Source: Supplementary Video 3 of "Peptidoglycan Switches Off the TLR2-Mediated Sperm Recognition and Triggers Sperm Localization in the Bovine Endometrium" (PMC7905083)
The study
The authors use cultured bovine endometrial epithelial cells and intact pieces of pre-ovulatory bovine endometrium (ex vivo explants) to ask how low levels of bacterial ligands of the receptors TLR2 and TLR4 affect the interaction of sperm with the uterine lining.

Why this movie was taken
It is the synthetic TLR2 agonist condition. An explant was exposed to pam3Cys (10 pg/ml) for 3 h, then given 5 million washed, frozen-thawed bull sperm pre-stained for 15 min with the mitochondrial dye JC-1, which lights up the sperm midpieces (red); heads and tails are not labelled by it. The explant tissue is not separately labelled. Single panel, epifluorescence microscope with a heated stage; focus was adjusted during recording. The caption gives capture at 5 min and again 30 min after adding sperm; which one this file shows, the frame interval and the scale are not stated. No clock or scale bar is visible in the two frames supplied.

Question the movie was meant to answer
Where are sperm found on an explant pre-exposed to pam3Cys, and how do they behave there?

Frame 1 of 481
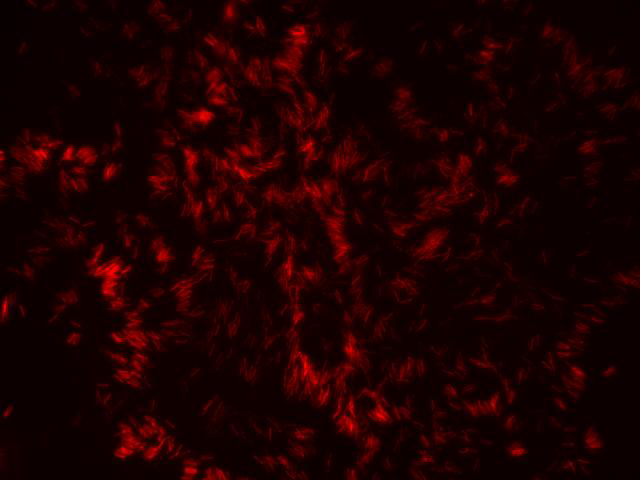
Hundreds of bull sperm lie over the pam3Cys-primed endometrium, and their red JC-1 midpieces indicate polarised mitochondria. The midpiece packs mitochondria around the base of the flagellum, so each short streak marks one cell whose head and beating tail go unseen. The unlabelled explant carries a luminal epithelium that dips into uterine glands. In earlier bovine work, sperm entered these glands and met epithelial TLR2, starting a mild inflammatory response that recruits neutrophils and helps clear surplus sperm. Pam3Cys, a mimic of bacterial lipopeptide, engages TLR2 (with TLR1) beforehand; the experiment asks whether that priming alters where sperm settle and how they behave.

The sperm are already unevenly distributed: many sit in dense patches, with neighbouring midpieces often roughly parallel, while other areas hold few or none. Below the centre, crowded sperm border an elongated, nearly empty pocket. It could be a gland mouth or a surface fold, but without a tissue label, dark areas could equally be bare epithelium or tissue outside the focal plane. The parallel grouping probably reflects head attachment or mutual sperm alignment. The brightest clumps probably combine overlapping and defocused cells, so they do not show higher mitochondrial potential. One frame cannot separate bound from swimming sperm.

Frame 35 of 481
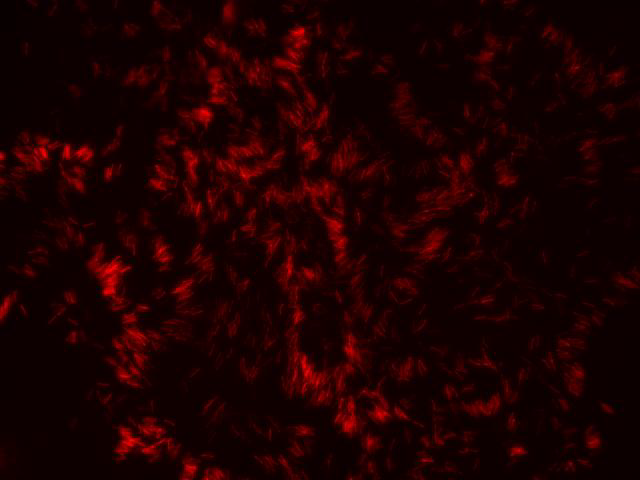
Most sperm are staying put while still moving, which suggests that they are tethered to the endometrium or held in crowded places, but two already swim free. One, beside the clump at the lower right, travels alone across bare tissue for about three midpiece lengths (some 40 µm, taking the bull midpiece as about 13 µm), turning sharply as it goes. It changes heading along its own long axis, so its flagellum is steering it. A second separates from the tip of the upper-left group and heads toward the upper crowd, so holding there can end in free swimming.

The dense patches and the crowded rim of the elongated pocket keep their positions, while midpieces within them repeatedly change angle and sharpness. This is probably flagellar beating: with the head held, each bending wave swings the midpiece about its base. Binding of the head to the epithelium would do this, but mucus, neighbouring sperm or surface folds could also restrain the cells, and the heads are unseen. Without an untreated explant, neither the holding nor the swimming can be credited to TLR2 priming.

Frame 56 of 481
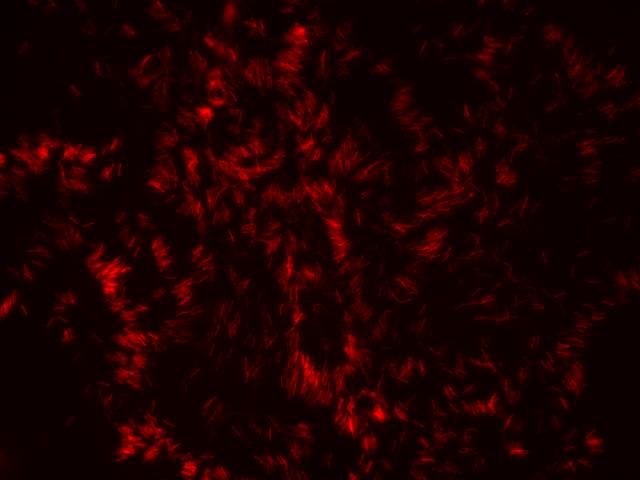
Most sperm remain held in place and keep working their flagella, while the two free swimmers carry on. The one at the lower right swims straight out of the field. The one from the upper-left group covers about two midpiece lengths (some 27 µm) and reaches the fringe of the upper crowd, where it overlaps beating neighbours; contact or attachment is not shown. Sperm can therefore leave a held group and arrive at another, so the settled population is not sealed off from the swimming one.

Elsewhere, individual clusters fan out, sharpen and blur while others nearby hardly change. Such local, unsynchronised motion fits each cell's own beat better than tissue drift or refocusing, which would shift neighbours together. It also means these sperm still have ATP for their dynein motors, probably from both glycolysis and the polarised midpiece mitochondria.

Just beyond the lower end of the empty pocket, sperm keep encircling a small, rounded gap. This could be a gland opening with sperm held along its rim, though a fold or a chance ring of cells would look similar without a tissue label. No sperm can be followed into the gap, so gland entry is not shown.

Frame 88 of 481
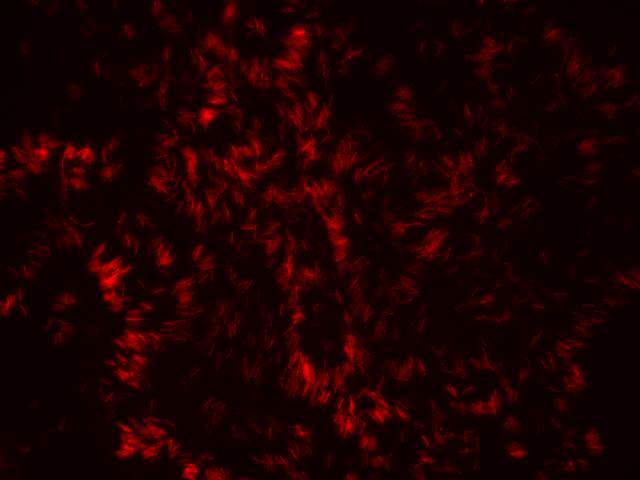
Most sperm keep beating in place, but traffic across the bare tissue continues. The sperm from the upper-left group passes along the fringe of the upper crowd for one to two more midpiece lengths and is then lost among its cells. A fainter midpiece, probably above or below the focal plane, moves outward from the small isolated groups beside the left-hand patch and fades after roughly three lengths. Another enters from the field's edge into the bare corner beside the lowest patch. Swimmers are thus few but regular, and some probably move at other depths.

In the dense left-hand patch, midpieces fan apart and close up again without the patch moving, as expected if each flagellum pushes against a restrained head. The lower ring's outline loosens and returns as its sperm beat, so this is no sign of release; the gap remains a possible gland opening.

The known midpiece length, about 13 µm, gives a rough scale: the elongated pocket is about three midpieces, or some 40 µm, wide. That is plausible for a gland mouth, but equally for a surface fold, and no entry is visible.

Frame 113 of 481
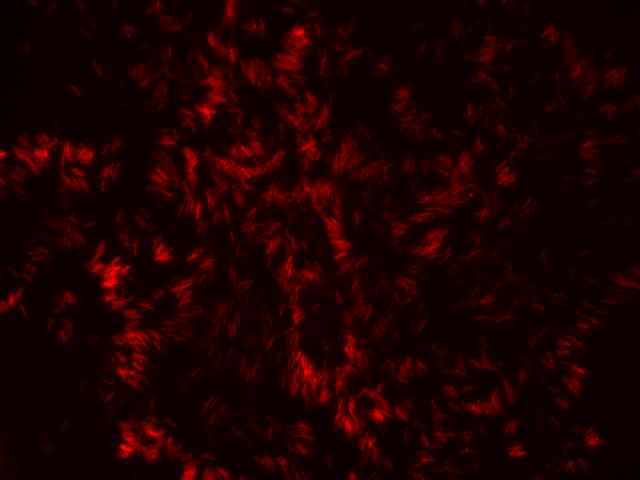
Most sperm remain anchored and beating, while a single sperm swims through the bare corner beside the lowest patch, gaining about two midpiece lengths (some 30 µm) without meeting a group. Clusters in the left-hand patch alternate between separate midpieces and a blurred mass without leaving their sites, so the reading of restrained, motile cells holds for them. The total JC-1 signal has fallen only a few per cent, which bleaching could explain, so there is no sign that sperm lose mitochondrial polarisation while held.

The small lower ring is clearer again and in the same place, which supports a fixed surface feature over a chance grouping. Its gap is only about one to two midpieces across, so it could be a narrow gland opening or just a dip between folds. At the pocket's lower end, many midpieces lie across the rim rather than along it. Heads attached at the edge could produce this, but with heads unlabelled, it is unclear whether they point inward. No entry into either gap can be followed.

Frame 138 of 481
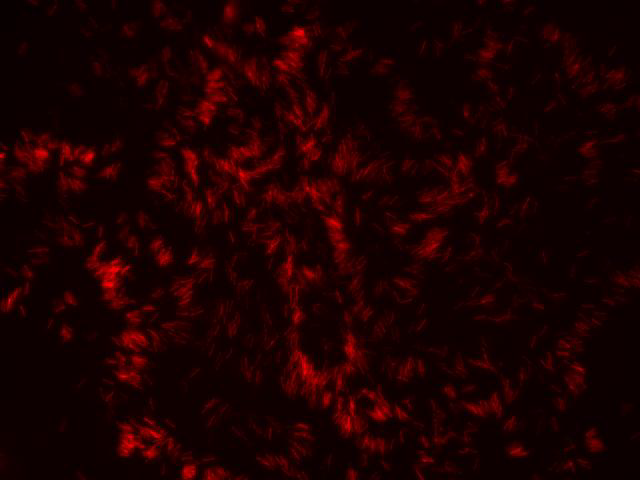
A sperm works free of the small outlying pair beside the upper-left group and swims away across bare tissue. Its midpiece first stretches out below the pair, then separates and travels along its own axis toward the sparse area beside the left-hand patch, covering about three and a half midpiece lengths (some 45 µm). It may have been a weakly held member of the pair or one that had paused there, but either way contact with a group need not be permanent.

The two small, isolated groups in the sparse area behave differently. Their midpieces spread into separate streaks, then draw back into compact spots, yet both keep their sites. With few neighbours to pen them in, crowding alone is a poor explanation. Head binding to the epithelium, or local trapping in mucus or a surface crevice, seems likelier. The change from streak to spot may mean that the beat also tilts the midpiece out of the focal plane, although overlapping cells could look similar.

Sperm still border the elongated pocket and the small lower ring, supporting both as stable surface features, but none can be followed inside.

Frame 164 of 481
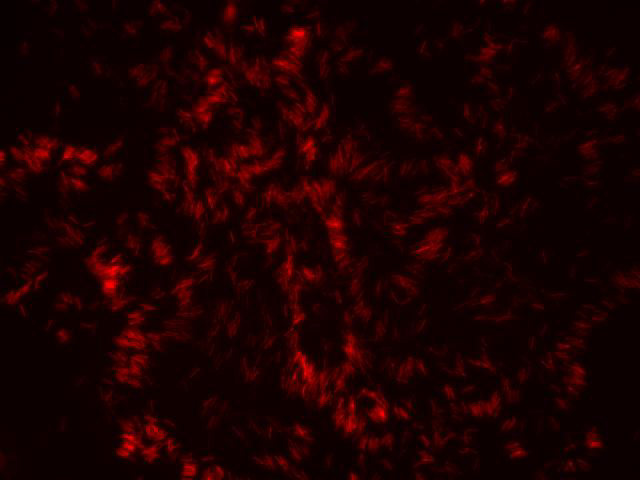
A group of sperm held at the field's edge, outside the sparse area, starts to move off together. Its bright clump draws out into a row of slanted midpieces, one behind another, and the row's centre advances inward by about one midpiece length. Bull sperm are known to swim in aligned, dynamic clusters in mucus-like viscoelastic fluid (PMC5466690), so collective swimming is likely, though a moving strand of mucus could also carry them. The sperm freed earlier from the outlying pair crosses the remaining bare tissue and closes on the front of this row, which it may be joining.

Another sperm emerges from the upper side of the upper-left group and turns away over bare tissue. Meanwhile the left-hand patch behaves as restrained cells should: its upper midpieces splay and curl while those at its lower end stay clustered in one spot.

The small lower ring is sharply outlined again, with midpieces arching around the same gap, so a stable opening or dip remains likelier than a chance circle. None of its sperm can be followed inward.

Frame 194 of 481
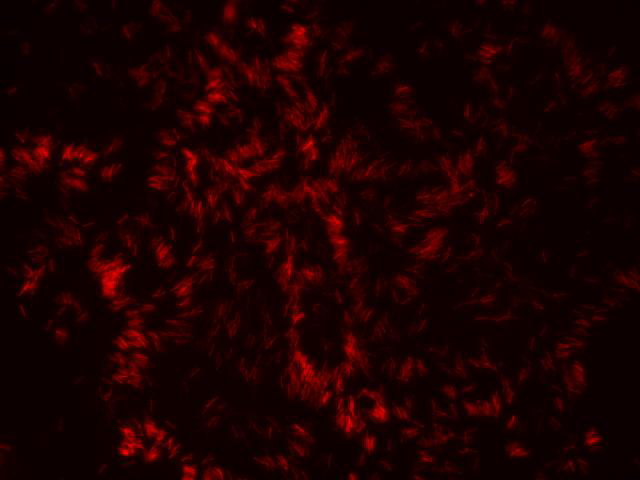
The row of sperm has left its original site at the field's edge, which is now empty. It advances inward by about another midpiece length (some 15 µm), becoming shorter and steeper as its cells draw together, while the small V of midpieces beside its starting point stays put. Swinging around fixed heads cannot empty a site, so these sperm have detached or slipped, or are being carried together. Their alignment fits the clustered swimming that viscoelastic fluid induces in bull sperm (PMC5466690), but the heads and any mucus are unseen.

Single sperm travel too. The one that emerged from the upper-left group swims four midpiece lengths to the field's edge. Another comes down from the upper crowd and approaches the compact clump on the inner side of the left-hand patch. Occupied sites can thus both lose and gain cells.

Most other sperm still beat in place. The small lower ring surrounds an especially distinct dark gap, which again favours a fixed opening or dip, but no sperm can be followed inside.

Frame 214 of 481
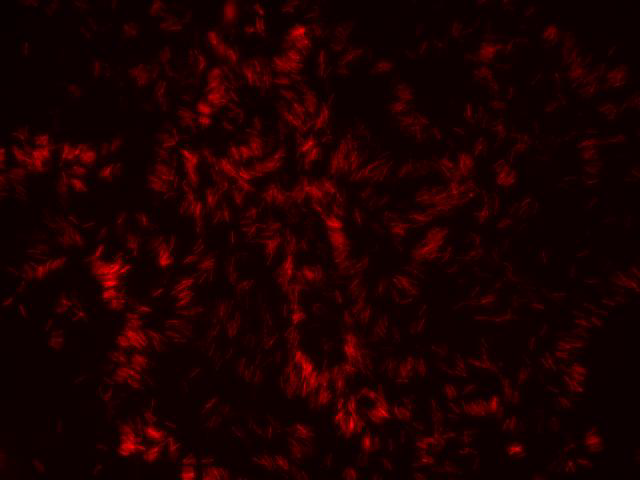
The travelling row keeps advancing along a curved path, about one and a half midpiece lengths (some 20 µm) in this interval, and lies flatter as it turns around the sparse area. Its midpieces follow one another nose to tail, with a separate one leading. Each cell's flagellum is probably pushing, with neighbours kept in line by shared fluid flow or mucus. The row gains ground more slowly per frame than most single swimmers, perhaps because it works against the surface, mucus or its own neighbours.

One such single sperm enters from the field's edge and crosses the bare corner beside the lowest patch, covering about three midpiece lengths. The sperm that came down from the upper crowd now lies against the compact clump inside the left-hand patch and can no longer be told apart from it; whether it has attached is not shown.

The left-hand patch opens into a stack of nearly parallel midpieces at its old site, so its sperm probably have closely spaced anchorage points but beat independently. The small lower ring still surrounds its gap, without traceable entry.

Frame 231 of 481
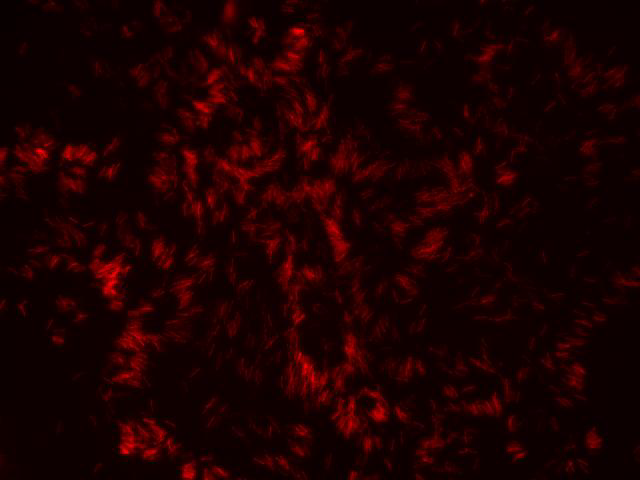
The travelling row begins to break up as it nears the left-hand patch. It moves on by about one and a half midpiece lengths, and its slanted line separates into several short midpieces at different angles, with leading cells ahead of the rest. The sperm are therefore not rigidly stuck together. In viscoelastic fluid, bull sperm swim into and out of clusters in this way (PMC9535079), so fluid coupling is a good candidate, though mucus carrying them is not excluded.

Held cells behave differently. A small isolated cluster toward the lower right resolves from a compact spot into two or three side-by-side midpieces without shifting. This favours overlap of neighbouring cells, together with tilting, as the source of such bright spots, rather than unusually polarised mitochondria. The single swimmer in the bare corner carries on out of the field.

The long streak to the right of the elongated pocket remains, and both the pocket and the small lower ring stay bordered by sperm around dark gaps. No sperm can be followed inside.

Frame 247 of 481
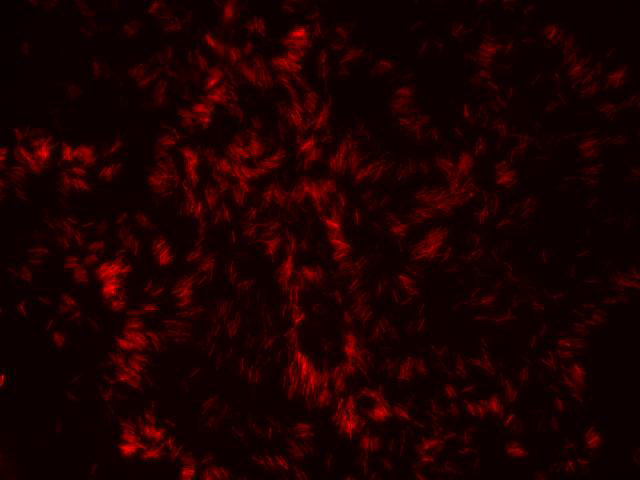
The travelling group reaches the flank of the left-hand patch, about seven midpiece lengths (some 90 µm) along its path from the edge site it left. Its midpieces now form two loose clumps beside the patch rather than a row. They may be slowed by contact with the settled sperm or with the surface that holds them. Arrival is visible; attachment is not.

A lone sperm has probably also come into view: a bright midpiece-sized spot appears abruptly at the edge of the field, in bare territory to the left of the lower patches, where no sperm was visible just before. A held cell tilting into focus could look the same. A fainter sperm also moves along the field's upper edge toward the upper crowd.

The held cells give the contrast. In the sparse area, two midpieces meeting in a small V persist at one site, while the left-hand patch merges and separates again without moving. The small lower ring loosens along its upper side as its sperm beat, and its gap remains, with no traceable entry.

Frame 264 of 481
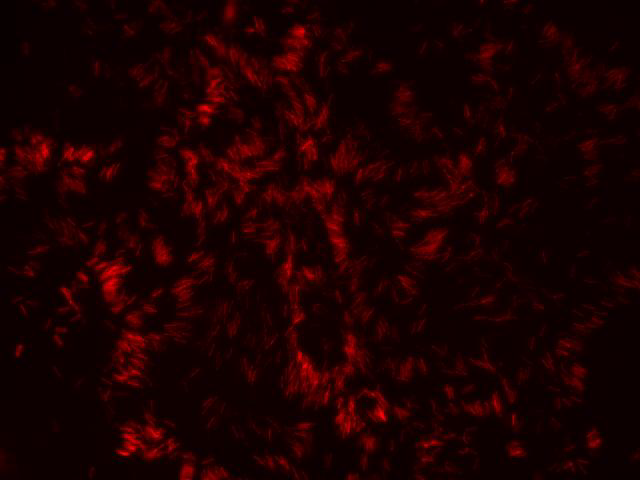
The newcomer at the field's edge is a free-swimming sperm. Its single bright midpiece advances steadily inward, covering about two midpiece lengths (roughly 25–30 µm) along its own long axis, as expected when the flagellum drives the head forward, and unlike passive sideways drift. With the frame interval unknown, its speed cannot be given. It is still crossing bare territory, so it shows neither attachment nor recruitment.

The group that travelled in from the edge has turned down along the flank of the left-hand patch. It splits into two clumps, one beside the patch and one stretching toward the small isolated group below it, so the newcomers are now mixing with sperm that had long kept that site. Elongated midpieces briefly bridge the two. This is collective movement ending among held cells, although tilting and overlap hide which individuals have stopped.

Most other sperm keep beating in place. The small lower ring stands out around its gap, still without traceable entry. Free swimming is evidently possible on this explant, so most sperm are probably restrained by local contact rather than lacking propulsion.

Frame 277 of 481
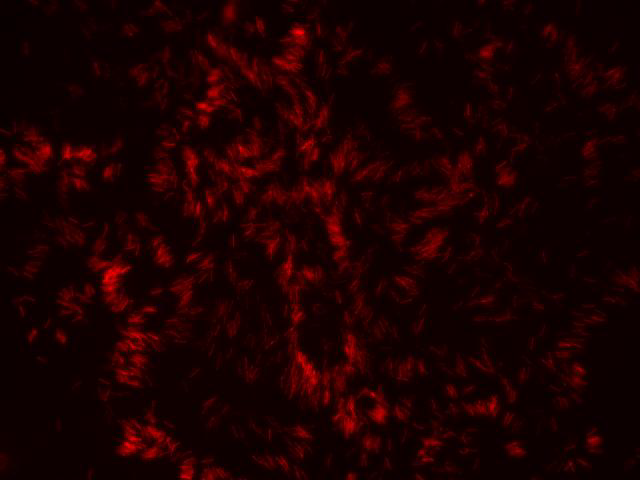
The free swimmer keeps travelling on its own at an almost unchanged pace. It advances nearly two more midpiece lengths (about 25 µm) toward the sparse group beside the left-hand patch, rotating as it goes, so the flagellum is probably steering it along the surface or against mucus. It remains in bare territory, so attachment is not shown.

Ahead of it, the sperm that arrived from the field's edge settle into two clumps. One merges with the small isolated group to form a loose cluster of midpieces at mixed angles; the other stays on the side facing the patch. Their travel has nearly stopped while their midpieces still swing, as expected if contact with the surface or with held cells now restrains them, though they could also be idling in mucus.

The pair below the cluster closes into one compact spot without leaving its site. The left-hand patch bends into a crescent in place, consistent with tails swinging from restrained heads. The pocket and lower ring keep their gaps, without traceable entry.

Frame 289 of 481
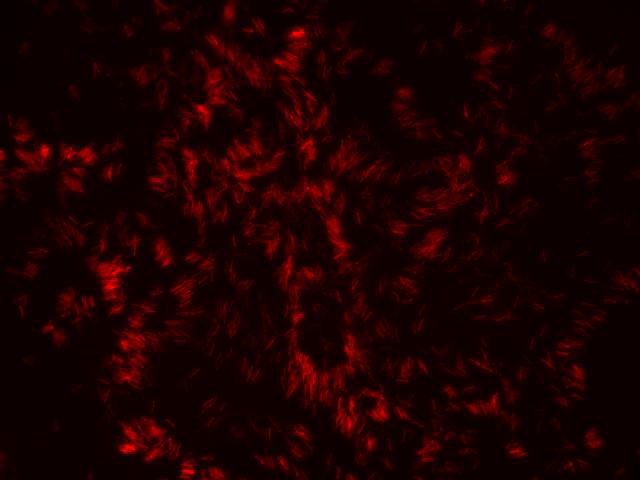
The free swimmer has now closed in on the small pair of held sperm beside the left-hand patch. Its midpiece advances in small, fairly even steps by a little over one midpiece length (roughly 17 µm), until it lies almost against the pair, which keeps its site. Its flagellum may be working against mucus or a surface it swims along. Near-contact is not attachment: only staying there while still beating would show capture, and it could instead pass over or under the pair.

In the loose cluster, the sperm that arrived last resolve on the side facing the left-hand patch as two parallel midpieces and creep slightly downward. The patch's crescent straightens into a stack of midpieces, undoing the earlier bend, which again points to beating around restrained heads.

At the upper-left group, several midpieces begin to stand out from its upper margin, as if part of the group is lifting away. Both gaps remain open, with no traceable entry.

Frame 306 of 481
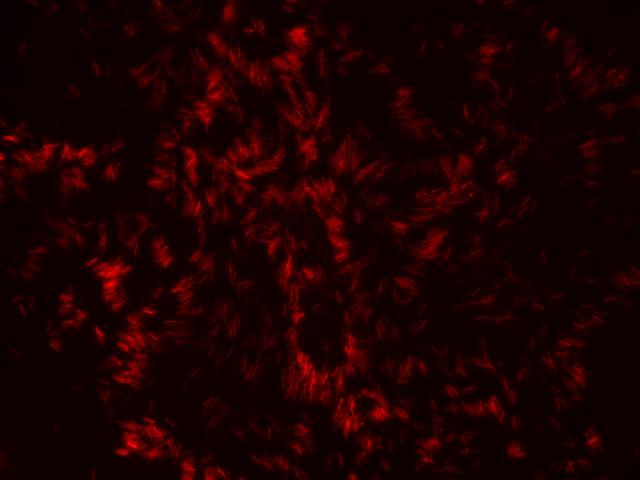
The free swimmer slides past the held pair and into the loose cluster beside the left-hand patch, where its midpiece comes to lie among the others; the pair stays at its site. A different sperm leaves as it arrives. One of the midpieces that had travelled in from the field's edge pulls away from the cluster's inner side, turns steeply and moves about two and a half midpiece lengths (some 30 µm) into the gap beside the lower patches. Both can be followed at once, so this is not the same cell deflected. The departing sperm had paused in the cluster, so holding there was brief and reversible, although collision with the newcomer could also have nudged it out.

At the upper-left group, a small clump of sperm separates from the upper margin and moves outward by about a midpiece length, toward the field's edge. Collective departure is therefore not unique to the earlier row.

Elsewhere the sperm beat in place, and the pocket and lower ring keep their gaps, with no traceable entry.

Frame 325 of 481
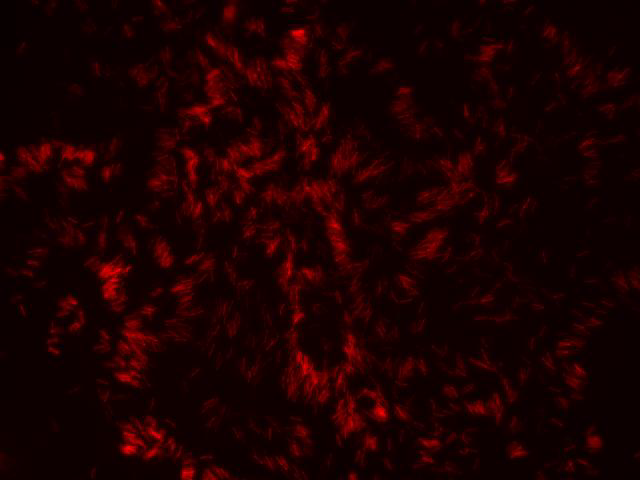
The clump that separated from the upper-left group leaves the field, so that group has lost several sperm for good. The bright midpiece seen at the edge belonged to this departing clump, and its margin there is now bare. Because several cells left together, they probably swam as a cluster or were carried on shared mucus rather than each detaching by chance.

The sperm that moved into the gap beside the lower patches has nearly stopped. Its midpiece holds almost the same place, blurring and dimming. Contact with epithelium or mucus could have stalled it, and tilting or a move out of focus could explain the dimming.

The swimmer that entered the loose cluster does not visibly come out. The cluster's midpieces cross, then open into an arc around a tiny dark centre, probably sperm swinging apart rather than a new gland-like opening, since this outline was absent earlier.

The left-hand patch, elongated pocket and small lower ring keep their sites, with no traceable gland entry.

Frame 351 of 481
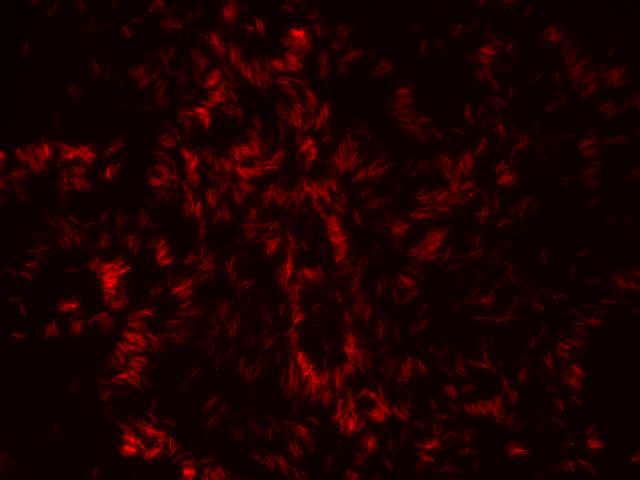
A sperm works free of the small pair in the sparse area and swims outward. Its midpiece first projects from the pair as a flat streak, then separates and moves between two and three midpiece lengths (about 30–35 µm) across bare tissue toward the field's edge. The pair had kept its site for most of the recording, so this is good evidence that long holding can end, although a sperm passing beneath the pair could look similar.

Beside it, the arc in the loose cluster dissolves. Its upper midpieces draw into one short, bright spot and the lower ones into another, so the dark centre was a passing gap between beating cells. The sperm that had stalled in the gap beside the lower patches curves back, lining up between this cluster and the lower end of the left-hand patch.

The lower ring behaves differently: its bright side opens into separate midpieces, yet its gap persists, supporting a fixed surface feature. No gland entry is visible.

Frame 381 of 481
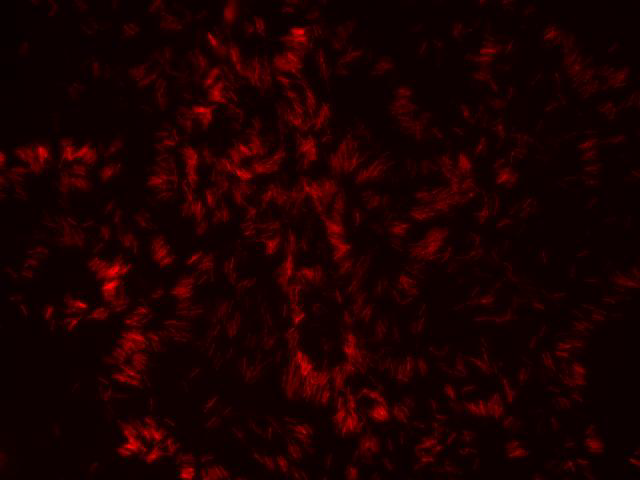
The sperm that left the pair swims out of the field, which makes its departure lasting. The pair's remaining spot drifts toward the upper cluster by a little over one midpiece length (about 15–20 µm) and resolves into a short, steep midpiece. Pivoting around a fixed head could cover part of that distance, but slipping of a weak attachment is likelier now that a neighbour has gone.

The rest of the loose cluster is also shifting. Its midpieces, with the sperm that had stalled beside the lower patches, line up into a short row that points at the lower end of the left-hand patch. These include sperm that arrived from the field's edge, so they are moving again after a pause, probably propelling themselves along the surface toward the crowd.

The upper-left row opens into two clumps at its remaining site, and the left-hand patch splits similarly in place. The lower ring keeps its gap and the pocket its bare interior, again favouring fixed surface features, without traceable gland entry.

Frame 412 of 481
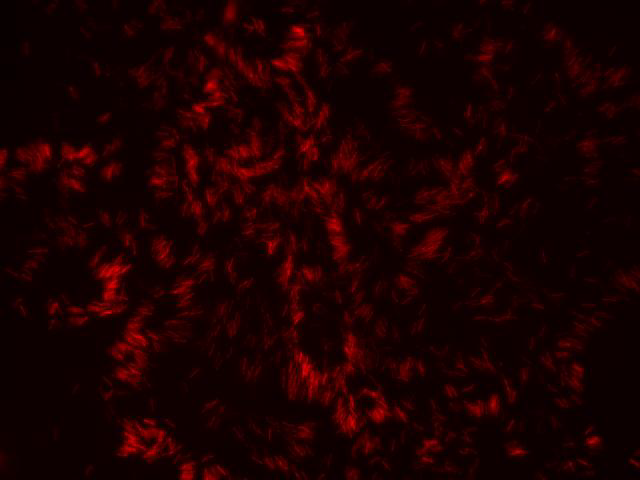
The loose cluster beside the left-hand patch is being drawn into that patch. Its midpieces align into long, flat streaks that reach the patch's lower end, and a bright midpiece now lies there where little was seen before. Sperm that came from elsewhere are thus joining a settled crowd, perhaps guided by its surface, by mucus or by fluid coupling to cells already there.

Single swimmers also exchange between groups. One emerges from the upper edge of the upper-left group and heads across bare tissue toward the upper crowd, covering two to three midpiece lengths (some 30 µm). Another leaves the scattered sperm above the left-hand patch, crosses about three midpiece lengths of bare tissue and meets the small outlying pair beside the upper-left group. It may have attached there, though overlap hides its fate.

In the patch below, midpieces arch around a small dark centre that has been visible there in many earlier frames, so it may be another fixed dip or opening. The pocket and lower ring keep their gaps, without traceable entry.

